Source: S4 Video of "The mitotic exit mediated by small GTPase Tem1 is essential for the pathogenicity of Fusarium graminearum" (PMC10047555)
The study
The authors delete genes for F. graminearum counterparts of yeast mitotic exit network proteins, including Tem1, Bub2 and Bfa1, and examine growth, septation, nuclei, reproduction and plant infection. In budding yeast, Bub2 and Bfa1 together form a two-component GTPase-activating protein for Tem1.

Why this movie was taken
It shows a hyphal tip of the FgBFA1 deletion mutant (ΔFgbfa1) expressing histone H1-GFP, which marks nuclei (green). Companion movies show the wild-type strain PH-1 and the FgBUB2 deletion mutant. Three stacked panels show the same field: top, GFP merged with the transmitted-light image; middle, GFP alone; bottom, transmitted light alone. The tip points right. The printed clock runs from 0.078 to 174.192 s over 43 frames, about 4 s apart on average. Scale bar 10 µm.

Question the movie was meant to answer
How are nuclei arranged in the hyphal tip of this mutant, and how do their positions change over time?

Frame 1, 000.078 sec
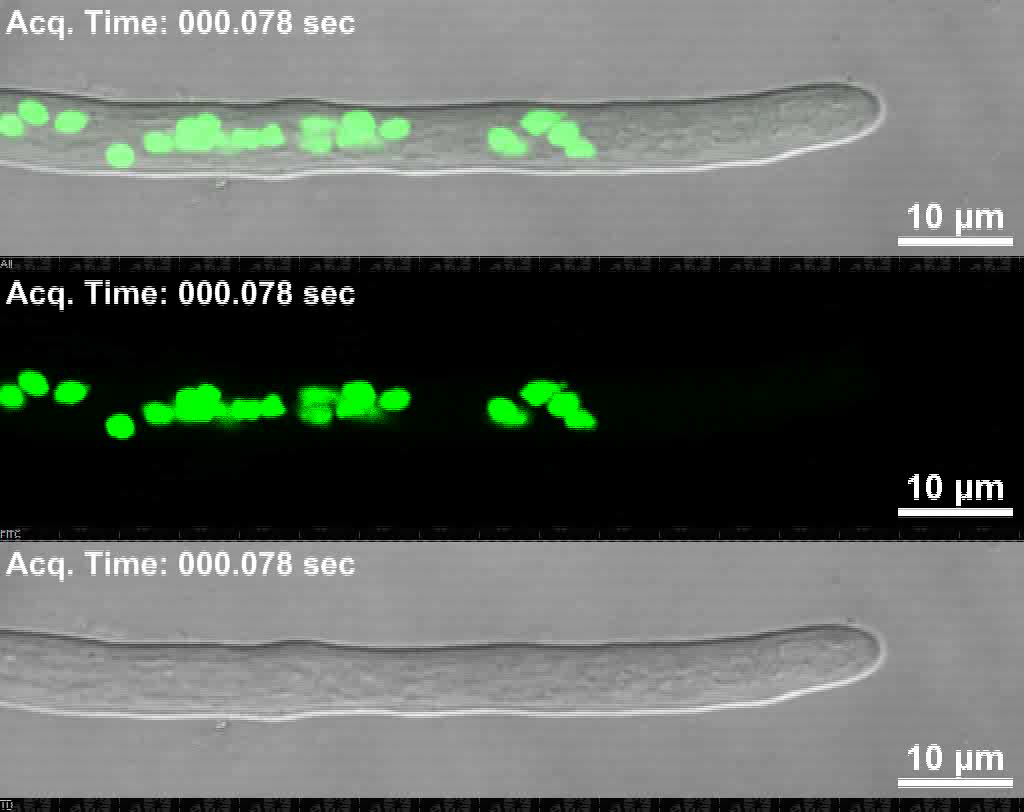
This is the apical compartment of a *Fusarium* hypha, a tube of shared cytoplasm that extends only at its dome. In filamentous fungi generally, vesicles feed wall and membrane growth at the tip, while microtubules and motors carry and space many nuclei behind it; in *Aspergillus nidulans*, dynein is needed to spread nuclei along hyphae (PMC6065395). Mitosis can proceed without cell separation, and septa later partition the tube. In budding yeast, Bub2–Bfa1 stimulates GTP hydrolysis by Tem1, restraining mitotic exit until the spindle is correctly placed. Deleting FgBFA1 should therefore leave Tem1 more GTP-bound, if the pathway is conserved. The movie asks how nuclei are arranged and move without this regulator; three minutes is suited to nuclear migration more than a whole division cycle.

At the start, H1-GFP marks roughly 17–20 nuclei, the count being uncertain where they overlap. They are unevenly spaced: a leading group shows four clear nuclei and a dimmer, out-of-focus signal beside the rearmost that is probably a fifth, about 7 µm of nucleus-free cytoplasm follows, and crowded clusters lie behind. The foremost nucleus sits about 25 µm from the apex, leaving a long nucleus-free tip. The chromatin is mostly in compact ovals, probably interphase, though the saturated signal hides internal condensation. No septum is evident among them. Whether this clustering is mutant-specific requires comparison with wild type.

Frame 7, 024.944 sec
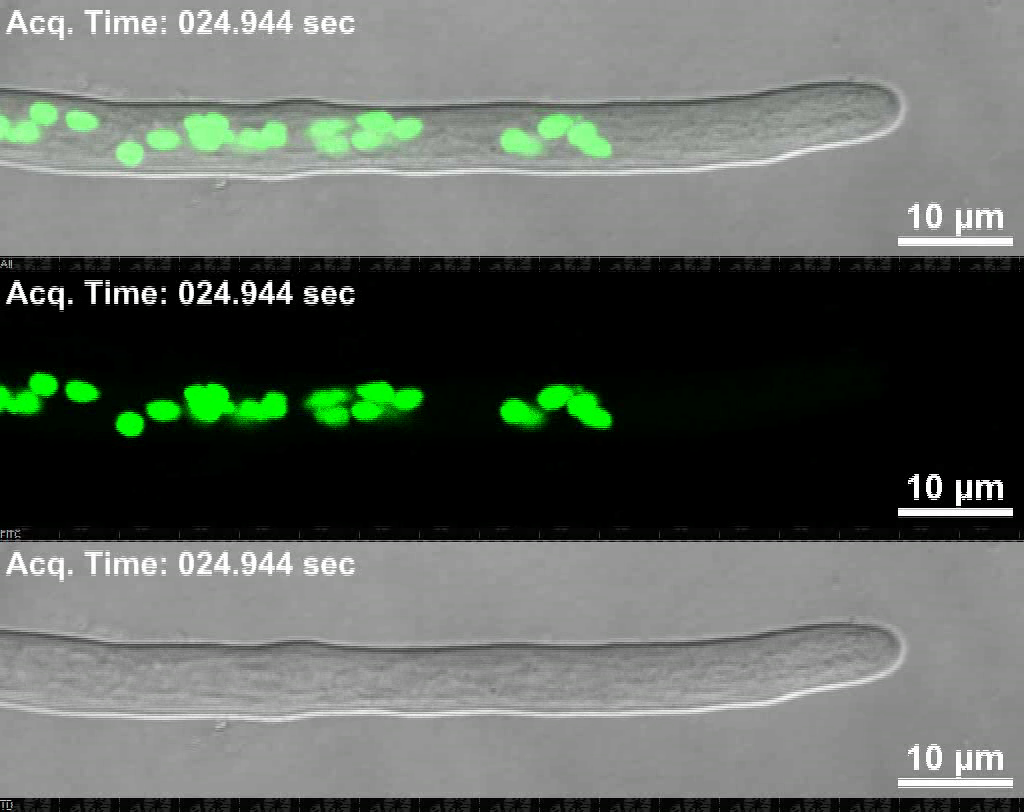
The hypha is growing at its apex, and its nuclei are being carried forward behind it. The dome advanced about 1.8 µm in 25 s (roughly 4 µm/min), while the bump in the lateral wall stayed put, so this is extension at the tip and not drift of the whole cell. The four leading nuclei moved about 1.2–1.4 µm as a group, nearly matching the apex and keeping the nucleus-free tip close to 25 µm long. Another nucleus is coming into view from behind.

Advance is uneven farther back: many nuclei moved about 0.7–1 µm, but the front of the crowded rear cluster barely shifted, and nuclei in the middle cluster spread slightly apart. Forward cytoplasmic flow probably carries the nuclei generally, with microtubules and motors pulling or holding individuals, though these frames cannot separate the two. The nuclei stay rounded or oval and none visibly divides, so this is repositioning. Without Bfa1, growth and forward nuclear transport still operate here.

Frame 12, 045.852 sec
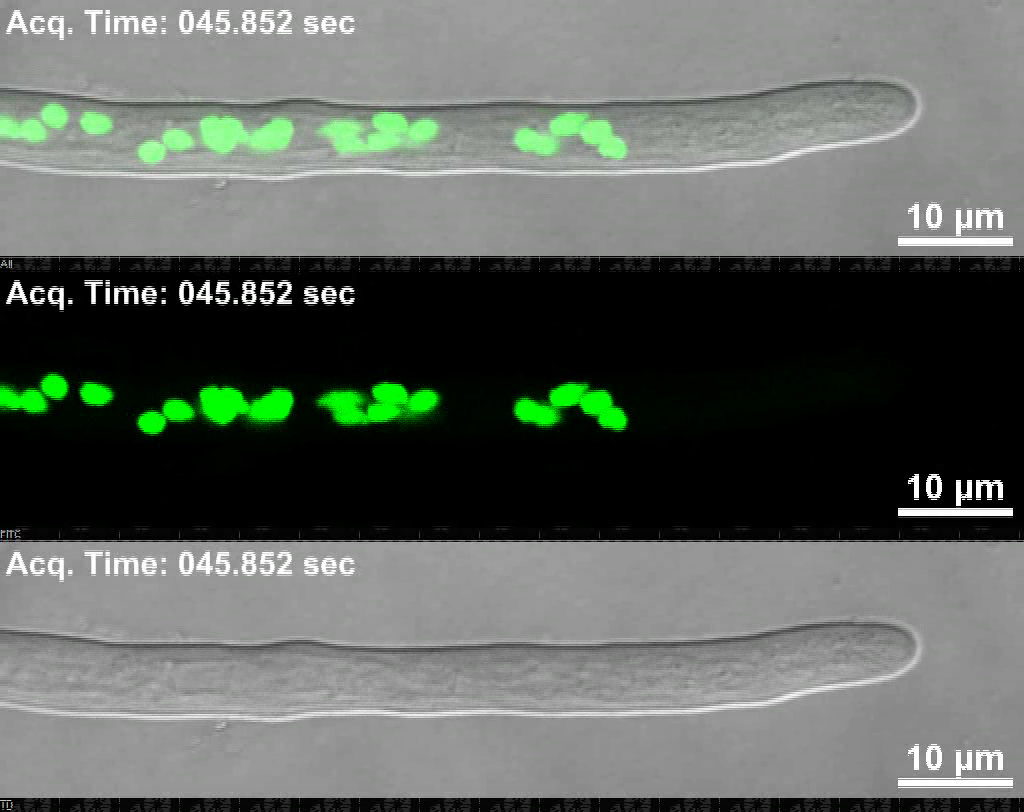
Individual nuclei are moving independently within the general forward advance, and one even backs up. The round nucleus trailing the crowded rear cluster barely moved for about 8 s, then travelled roughly 1.8 µm in the next 12–13 s, about 8 µm/min and twice the apical growth rate. It closed on the nucleus just ahead, which moved more steadily by about 1.2 µm. Two nuclei farther back made similar runs of 1.2–1.6 µm slightly earlier, mostly between 29 and 38 s; the rearmost of the two then slipped back about 0.5 µm by 46 s. Bulk flow alone explains such staggered sprints and a reversal poorly, unless flow varies sharply along and across the tube. A probable cause is brief microtubule pulls by dynein or another motor, as known from other filamentous fungi.

The apex grew another 1.3 µm (nearly 4 µm/min), and the leading nuclei kept pace, holding the nucleus-free tip near 25 µm. The crowded cluster is shortening because its rear advances faster than its front, which still lags, perhaps tethered. No nucleus visibly divides, so spacing changes only through unequal travel. The mutant can therefore still move nuclei individually.

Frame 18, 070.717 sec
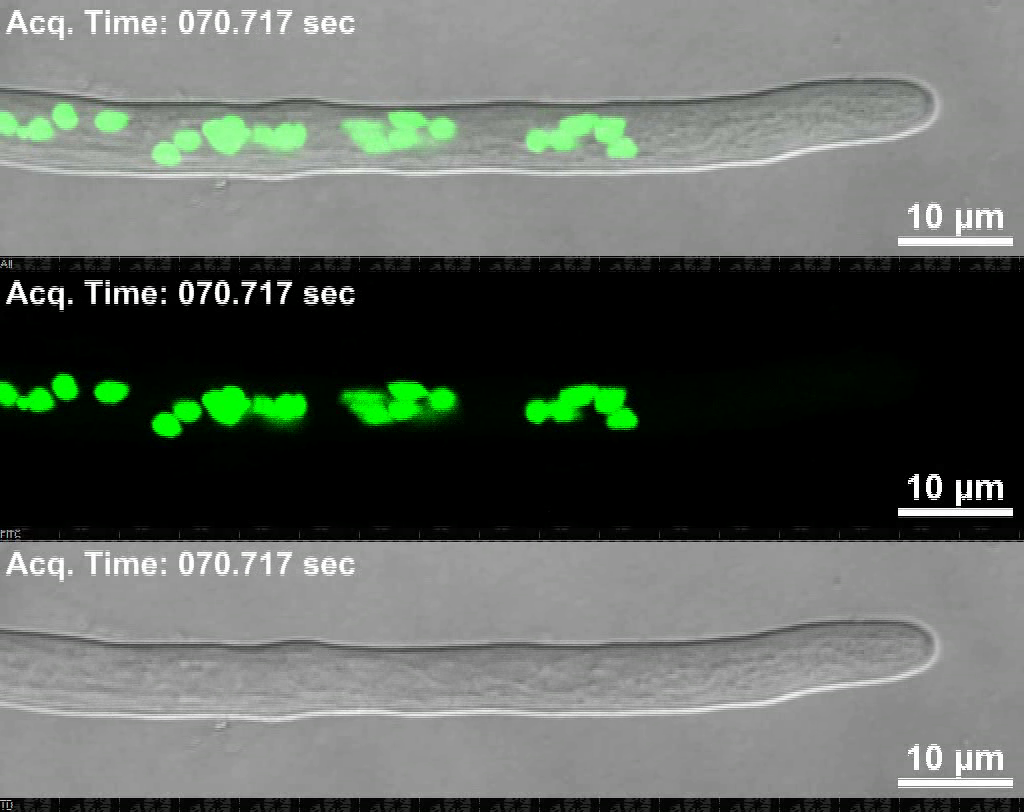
The hypha keeps growing at nearly the same rate, about 1.5 µm in 25 s, but its nuclear groups are now advancing out of step. The leading nuclei moved only about 1 µm, so the nucleus-free tip lengthened slightly, to roughly 26 µm. The middle group travelled about 1.5–2 µm and is closing on them, while the gap behind it widened by nearly 1 µm. Following groups can therefore outpace the apex, a sign that spacing is not set by tip growth alone.

The crowded rear cluster stopped shortening: its front is no longer held back and gained about 1.1 µm, while nuclei in its centre moved only about half as far. A small nucleus became distinct near its front, more likely two overlapping nuclei sliding apart than a division. The trailing round nucleus has settled to about 3 µm/min, so its sprint was transient. Farther back, the nucleus that had slipped rearward lost a little more ground, stood still for about 12 s, then ran forward about 1 µm in 8 s. Such stop-and-go travel fits intermittent motor pulling on top of shared forward flow, though neither is visible directly.

From about 50 s a small chromatin body, roughly 1 µm across, sits beside one of the rearmost nuclei and shifts around it. It could be a nuclear extension, a micronucleus or a partly hidden nucleus.

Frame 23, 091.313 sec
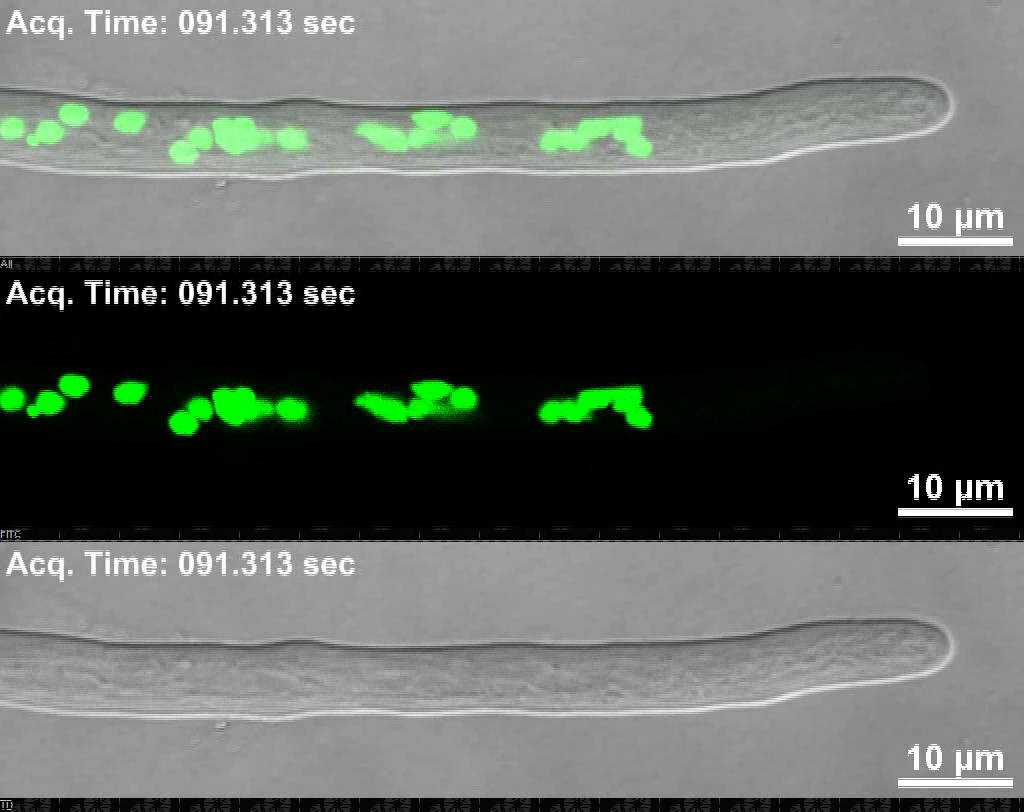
The nuclei are still carried forward with growth, but neighbours are travelling at clearly different speeds. The apex extended about 1.3 µm in 21 s (still nearly 4 µm/min) and the leading nuclei again matched it, holding the nucleus-free tip near 26 µm; their earlier lag was temporary.

In the middle group, the nucleus along the upper side and the foremost nucleus both advanced about 1.8–2 µm (5–6 µm/min), the upper one sliding past those beneath it, while the group's rear moved only about 1.2 µm. The group therefore lengthened. Flow alone would need to vary across the tube to do this, so motor pulling on individual nuclei probably contributes.

The front nucleus of the crowded rear cluster has stalled again, while the trailing round nucleus gained about 1.5 µm. The cluster is shortening once more, and the gap ahead of it widened to about 4 µm. Its release was thus brief, which suggests intermittent tethering. No division is visible, so clusters form and loosen here through unequal transport.

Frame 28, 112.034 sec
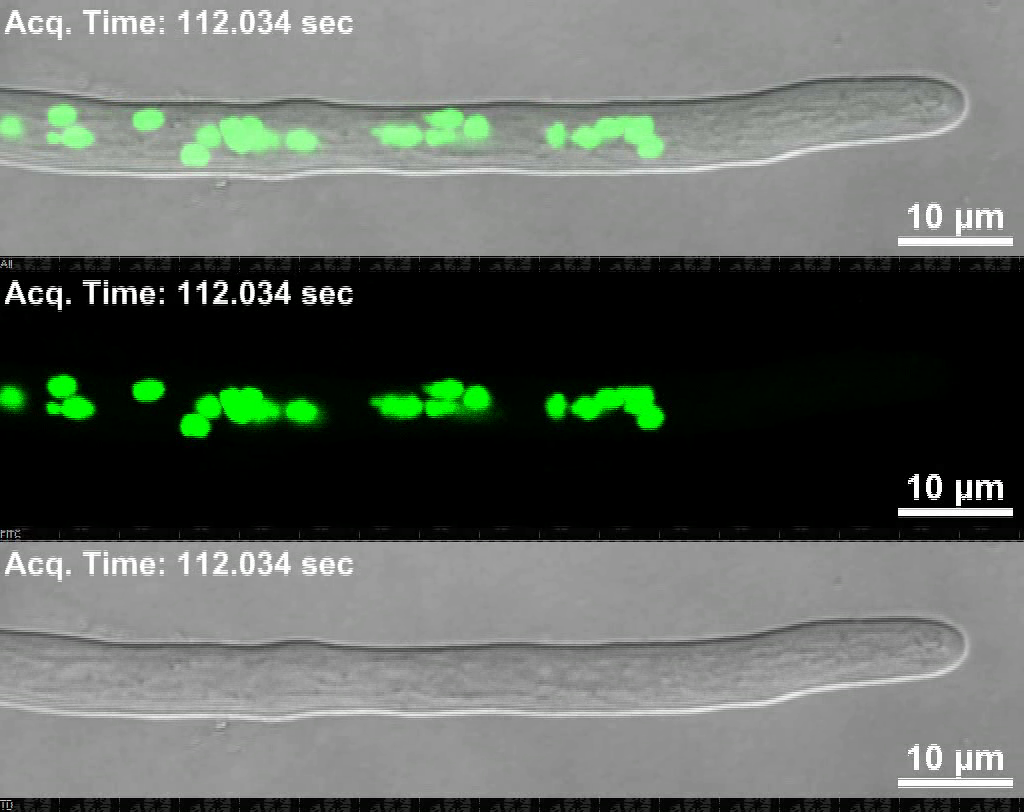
Nuclei in this compartment can travel in opposite directions side by side, which the hypha's shared forward flow cannot easily explain. Behind the rear cluster, one nucleus crept forward for about 8 s, then was displaced rearward by about 1 µm within one sampling step and ended nearly 1 µm behind its start. Its neighbour across the tube simultaneously jumped forward, gaining about 2.5 µm overall. The small chromatin body beside this neighbour jumped forward with it and kept its place at the nucleus's rear, so the two nuclei probably did not swap sides between samples, and the body is probably attached to or carried with its nucleus. Opposing microtubule pulls are the likely cause, though local counterflow remains possible.

The apex extended another 1.3 µm (still nearly 4 µm/min). In the leading group, the rearmost nucleus almost stalled while those ahead advanced about 1 µm, opening a gap, and the group now resolves as at least five nuclei with no division visible. The rear cluster now moves more evenly, by 0.7–1 µm, and its front has resumed advancing, consistent with intermittent holding. Without Bfa1, individual nuclear motility evidently persists.

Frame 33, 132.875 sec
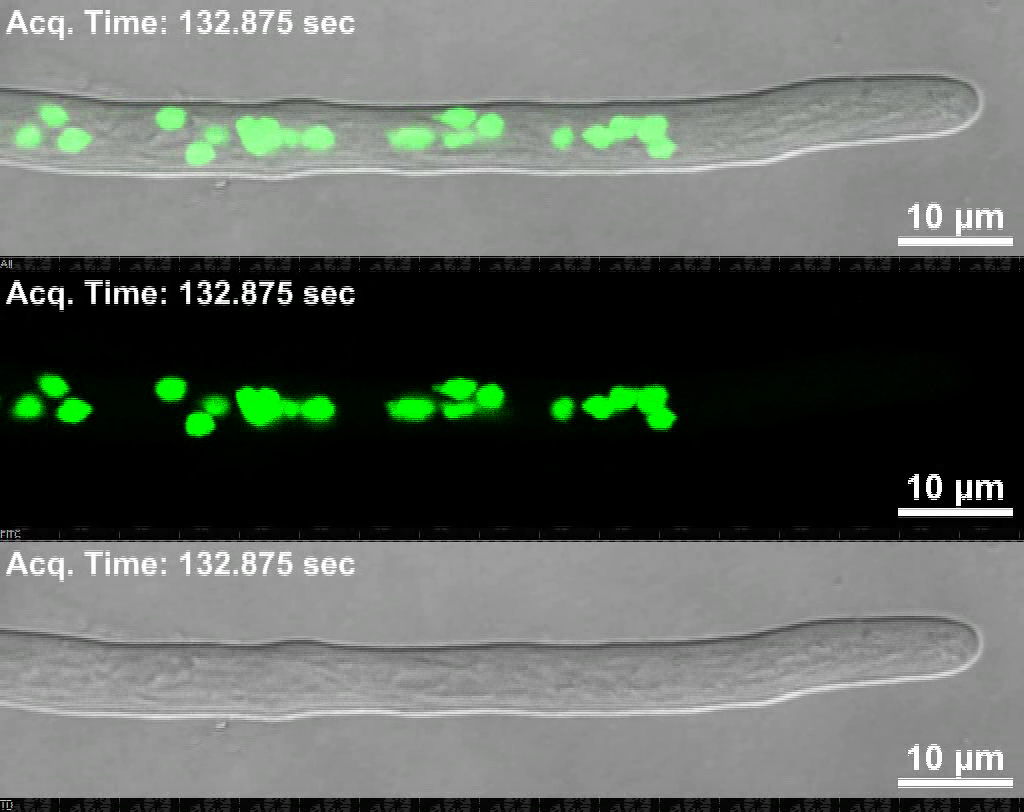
Nuclei in the subapical cytoplasm are still changing direction, which strengthens the case for individual pulling over shared flow. Behind the crowded cluster, one nucleus held still for about 12 s, then shifted roughly 0.9 µm rearward within one sampling step. The nucleus entering behind it moved forward about 2 µm around the same time, then slipped back slightly. A third drifted back about 1 µm, then partly recovered. Microtubule motors pulling in alternating directions are the probable cause. The small chromatin body that accompanies this third nucleus stood briefly clear of it near 116 s, then merged with its signal by 129 s; overlap or a retracting nuclear extension is likelier than fusion.

In the crowded cluster, the pattern has reversed: the front and centre advanced 1.3–1.5 µm while one nucleus near its rear gained only 0.4 µm, so holding is not a fixed property of the front. The nucleus behind moved nearly 2 µm, closing on this stalled one. The apex grew another 1.3 µm, slightly faster than the foremost nucleus. No division is visible.

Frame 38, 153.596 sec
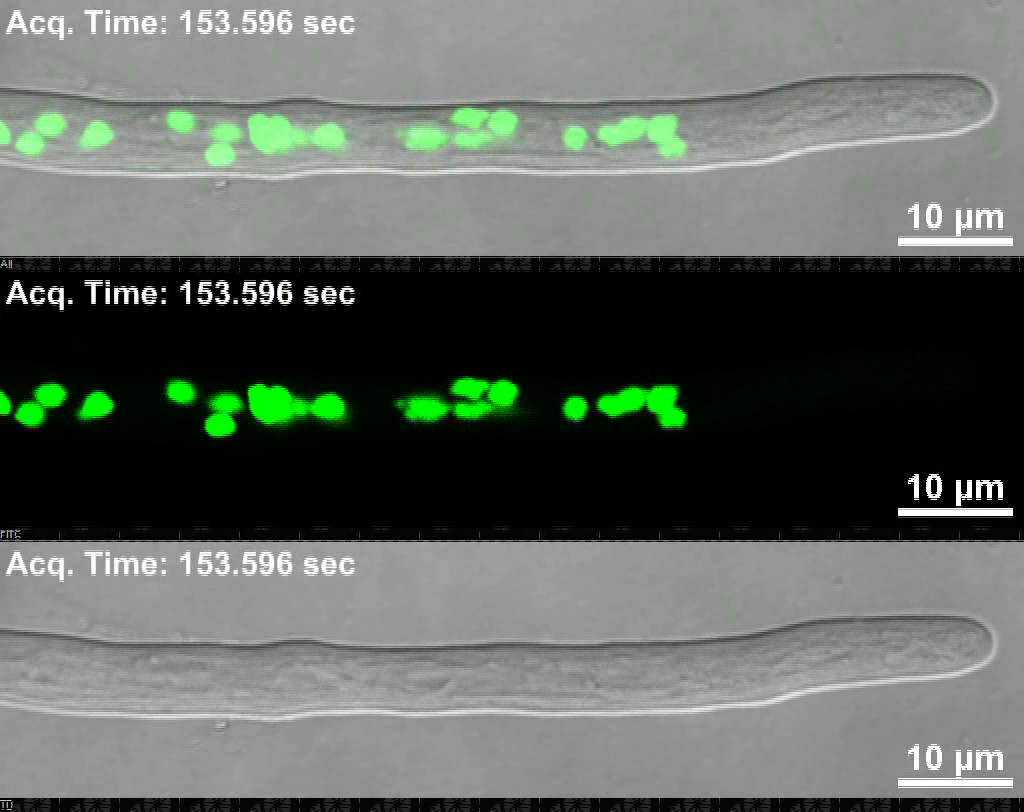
The forward nuclear groups are now moving almost as units, while the nuclei behind them still travel independently. The leading group advanced about 1 µm, the middle group about 1 µm and most of the crowded cluster 0.9–1 µm, with little change in internal spacing. Apical growth of about 1.2 µm (roughly 3.4 µm/min) nearly matches this, so shared forward flow or evenly balanced transport could carry these nuclei.

At the cluster's rear, the nucleus that had been stalled is now the fast one: it ran forward about 1.8 µm (over 5 µm/min) and drew almost level with its neighbour across the tube, which gained only about 1 µm. The nucleus following it, which had just been catching up, slowed to about 0.9 µm. Holding and running thus alternate in the same nucleus, which fits intermittent tethering and motor pulling. In the following trio, one nucleus gained 2 µm, another made no net progress, and a third slipped back 0.8 µm before recovering, so the trio spread as another nucleus entered behind. Differing microtubule pulls probably explain this. No division is visible.

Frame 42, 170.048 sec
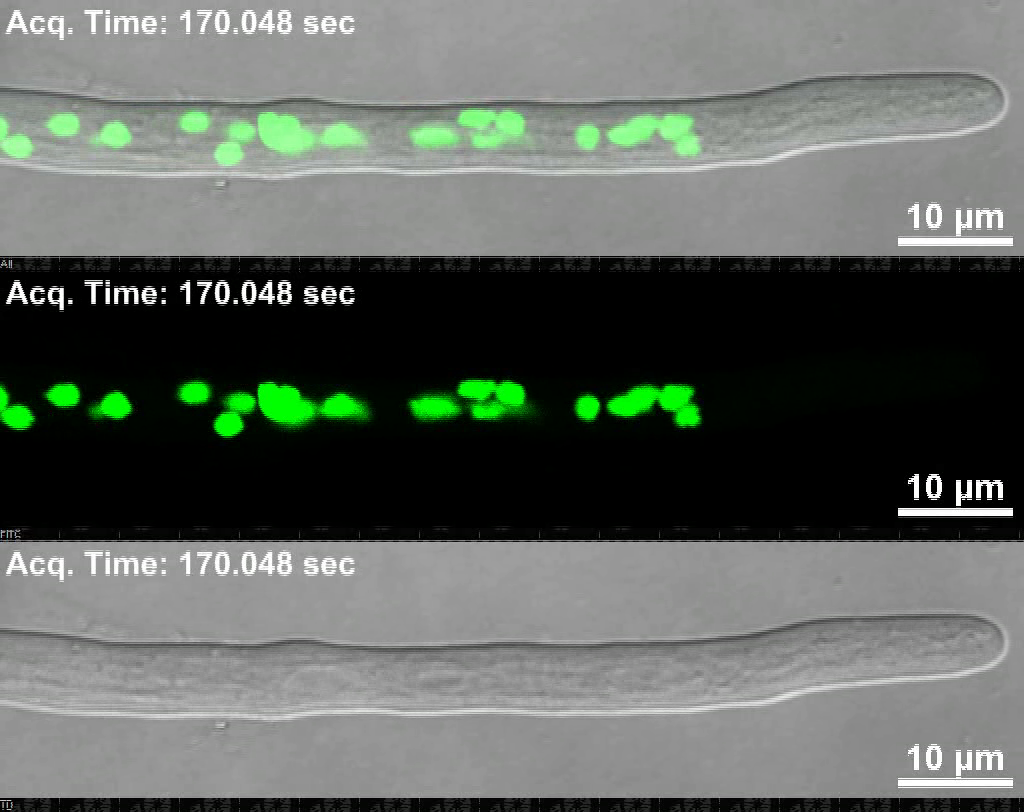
The rear nuclei are still being moved in opposite directions while the forward compartment advances with tip growth. In the following trio, the foremost nucleus travelled about 1.6 µm forward, mostly in the first 8 s. The second jumped about 0.8 µm, paused, then gained a little more. The third edged forward, then slipped back about 1.3 µm over some 12 s. Opposing microtubule pulls remain the probable cause, with local counterflow not excluded.

A small, dimmer chromatin body reappeared behind the foremost nucleus of this trio as it moved ahead. This weakens nuclear fusion as an explanation for the earlier merging; a drawn-out nuclear extension or a partly hidden, out-of-focus nucleus fits better, and a single body is poor evidence for division.

The apex grew about 1.1 µm (near 4 µm/min). The leading nuclei matched it, preserving the long nucleus-free tip, while the middle group gained only 0.6–0.8 µm. Without Bfa1, the hypha thus maintains its nuclear vanguard while nuclei behind it rearrange.

